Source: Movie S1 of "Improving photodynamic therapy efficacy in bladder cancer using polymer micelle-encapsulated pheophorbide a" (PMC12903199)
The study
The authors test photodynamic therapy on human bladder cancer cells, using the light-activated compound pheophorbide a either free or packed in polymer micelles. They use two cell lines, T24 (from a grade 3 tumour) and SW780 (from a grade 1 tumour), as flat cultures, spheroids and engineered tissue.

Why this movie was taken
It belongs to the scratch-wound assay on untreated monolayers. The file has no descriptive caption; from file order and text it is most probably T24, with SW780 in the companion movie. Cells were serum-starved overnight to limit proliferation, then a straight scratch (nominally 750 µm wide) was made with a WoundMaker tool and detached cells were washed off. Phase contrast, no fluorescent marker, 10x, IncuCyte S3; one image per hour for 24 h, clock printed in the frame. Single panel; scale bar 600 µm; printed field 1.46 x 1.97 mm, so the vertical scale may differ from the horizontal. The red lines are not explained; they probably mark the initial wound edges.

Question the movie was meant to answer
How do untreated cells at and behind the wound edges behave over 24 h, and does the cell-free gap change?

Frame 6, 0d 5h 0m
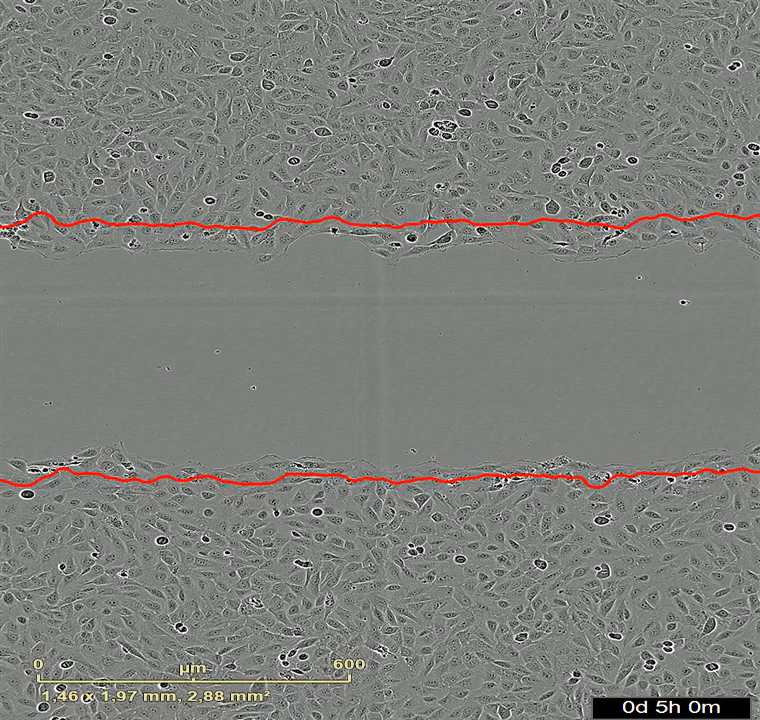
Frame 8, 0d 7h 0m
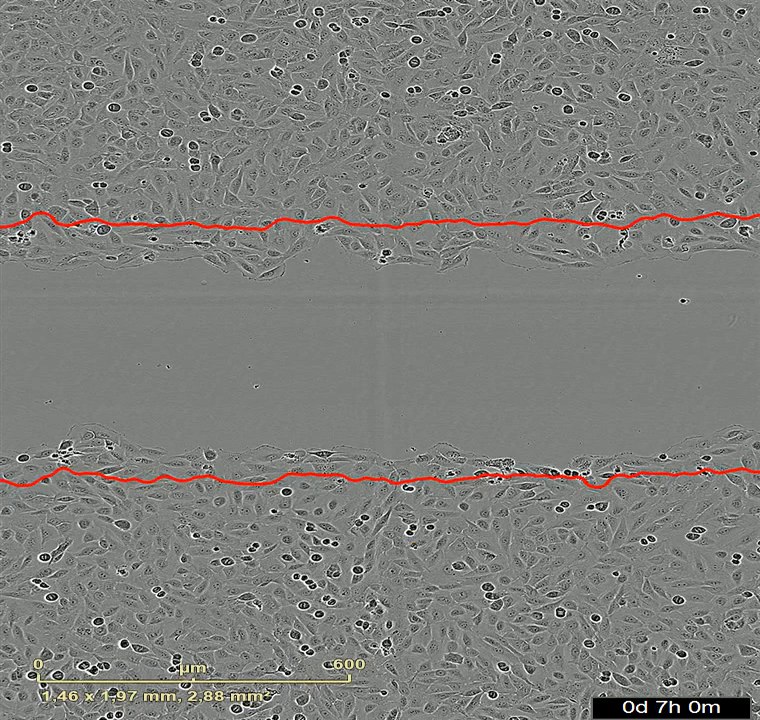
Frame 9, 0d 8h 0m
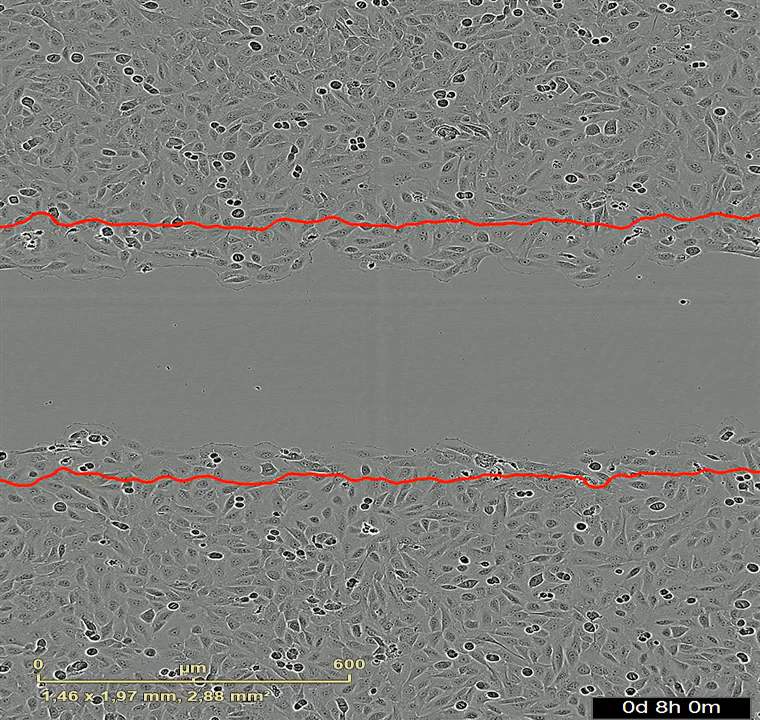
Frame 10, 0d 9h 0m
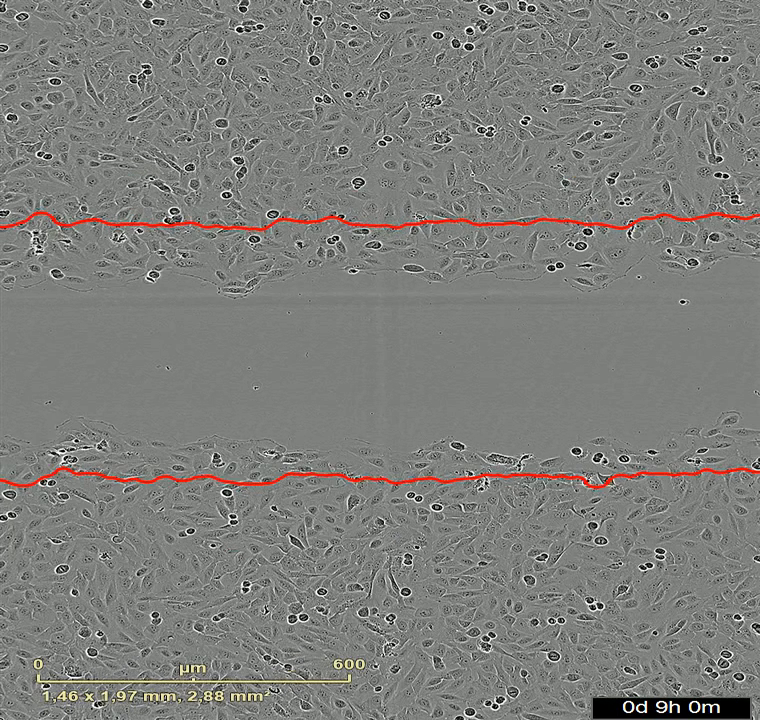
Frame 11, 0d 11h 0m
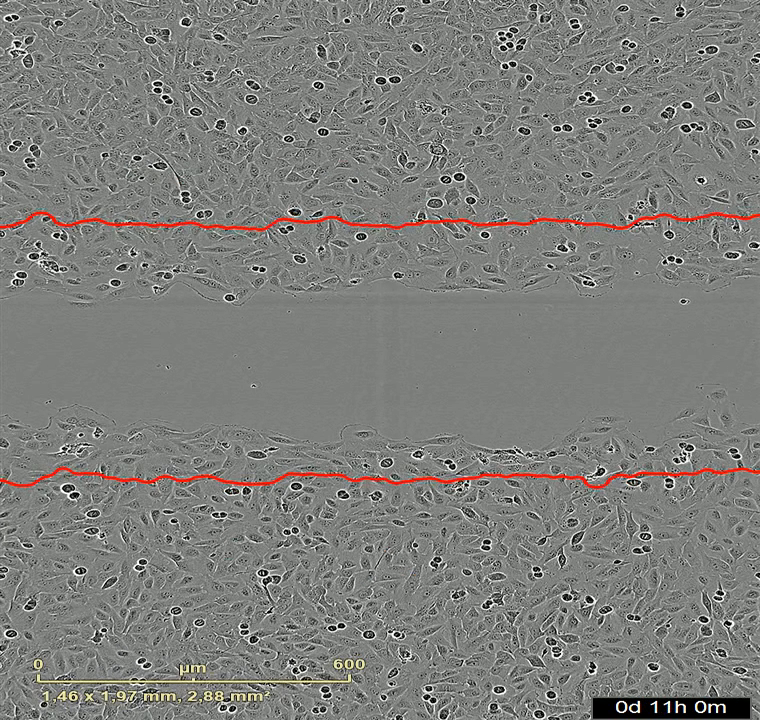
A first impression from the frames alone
Sheet-wide wave of probable mitosis in serum-starved cells, with an early trough. Frames: round refractile cells and tight pairs are few at 0 to 3 h, rise from about 5 to 7 h, peak near 11 to 12 h and fall by 14 h without stopping. Some have a central bar like a metaphase plate, and flat cells replace many within about an hour. Established: starvation is meant to limit proliferation, and 5 to 12 h is early for cells re-entering from G0 to reach mitosis. Inference: cells already in S or G2 were held back by starvation, washing or cooling, then released together. Because the wave reaches far from the wound, medium change or handling is likelier than a signal from the edge. The assay is therefore not division-free.

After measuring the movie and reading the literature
Starved bladder cancer cells divide in a burst
In one movie of a wound-closing test meant to limit cell division, hardly any bladder cancer cells are dividing at the start, then many divide at about 11 hours, both near the wound and far from it; the cause is untested.

First, what is missing. The cause could not be tested: there is one T24 movie from one well, no unstarved, unscratched or still-starved control, and no DNA or cycle marker. Figure S4 was not provided.

The paper starved cells overnight so that wound closure would reflect migration more than division. This movie, most likely T24 because its missing 10 h frame matches the T24 curve, shows that division was not absent. In a far-field tile, mitotic figures numbered 0, 0, 5, 14, 11, 19, 11, 3, 4, 6, 2 and 4 at 0, 2, 4, 6, 8, 11, 12, 14, 16, 18, 21 and 24 h. Blinding there was imperfect. Shuffled patches, labelled before I had seen any curve (103 of 240 mitotic), and a classifier give the same rise and fall. Sharpness does not drop with the counts at 14 h.

Many rounded cells carry a central bar, and tight pairs are common. Of eight bar-bearing cells followed, none keeps the bar at its position two hours later, but only one clear and one possible daughter pair could be linked. Mitosis is still much the best reading.

In all seven distance bands the early rate is lowest and the 11-13 h rate exceeds the 14-17 h rate, with no ordered lag from the edge. It is better called a burst than a wave. It is not clean: it is weak in one band, the late rate equals the peak in another, and far-field classifier counts return to 60% of peak by 24 h.

The likeliest cause is serum withdrawal followed by return to culture medium, whose stated recipe contains 10% serum; re-feeding at time 0 is inferred. The first reader's release of cells held in G2 should give an earlier peak; a hold near G1/S or in S fits better, also by inference. Synchrony left from plating, or handling stress, remains open.

Synchrony after starvation is known: re-fed fibroblasts reach G2/M at about 24 h, and keratinocyte sheets start mitosis at 25-30 h. The confounding of scratch assays by division is known too. What is left is one cell line and an earlier time. The text and figures read do not report or plot it; Fig. 4 shows only wound density. SW780 gave no usable count and no 11 h peak in dark bodies.

The observation is real in this field. It is a caution about this assay, not evidence of how much division contributed to closure, which was not measured.

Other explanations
1. Plating synchrony: cells were seeded about 24 h before time 0, so 11 h is about 35 h after seeding. For: the schedule fits. Against: nothing measured. Untested; about 0.2, and it may combine with the main cause.
2. Handling stress (washing, cooling, treatment incubation) delaying the cycle. For: fits the trough. Against: cells simply held in G2 should divide in the first hours, but the peak is at 11 h; S-phase delay remains possible. Untested; about 0.15.
3. Signal from the wound edge. Against: no ordered lag in 7 bands and, on the top side, higher burst rates far away (15 per h beyond 340 um against 7-8 nearer). A fast diffusible signal is not excluded. About 0.05.
4. Death, detachment or vesicles. Against: plates and pairs. For: debris and small bright bodies are present early, and some patches could not be classed. About 0.03 as the source of the peak.
5. Focus or threshold artefact. For: sharpness and candidate number both rise early. Against: hand counts agree, and counts fall at 14 h with sharpness unchanged. About 0.02.

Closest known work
Nearest: PMC3329488, opened. 18 h serum starvation of dermal fibroblasts and adipose stem cells, then re-feeding, gives S at 20-22 h and G2/M at 24-26 h. Same: starvation-release synchrony. Different: normal cells, passaged at release, and much later.
PMC6131553, opened: starved confluent HaCaT sheets, re-fed with no wound, move sheet-wide at 8-16 h and begin mitosis at 25-30 h. Same: edge-free, sheet-wide response. Different: keratinocytes, later mitosis.
PMC12578354, opened: scratch assays do not separate proliferation from migration; no synchronised burst in the passages read.
PMC7529912, opened: fibroblast closure attributed to migration and proliferation; starvation slows it.
PMC6731503: not in the collection, unread.
Left as new: only the cell line and the early (11 h) time, in one well. Ten searches found no time-resolved mitotic burst in a T24 scratch assay.

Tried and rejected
The first strict dark-blob detector missed many round cells and most pairs; replaced by hand labels, a classifier and a tile count. SW780 counting was abandoned. Dark minima fell from 504 to 377, the opposite of growth, but flat cells lose contrast late, so they were not used as a cell-number measure; no increase in cell number was shown. The contribution of division to closure was not measured. The late rise (far field 39 at 24 h; former gap 20-34 per frame at 17-24 h) is reported but not explained: more cells enter the gap, and classifier false positives may add.

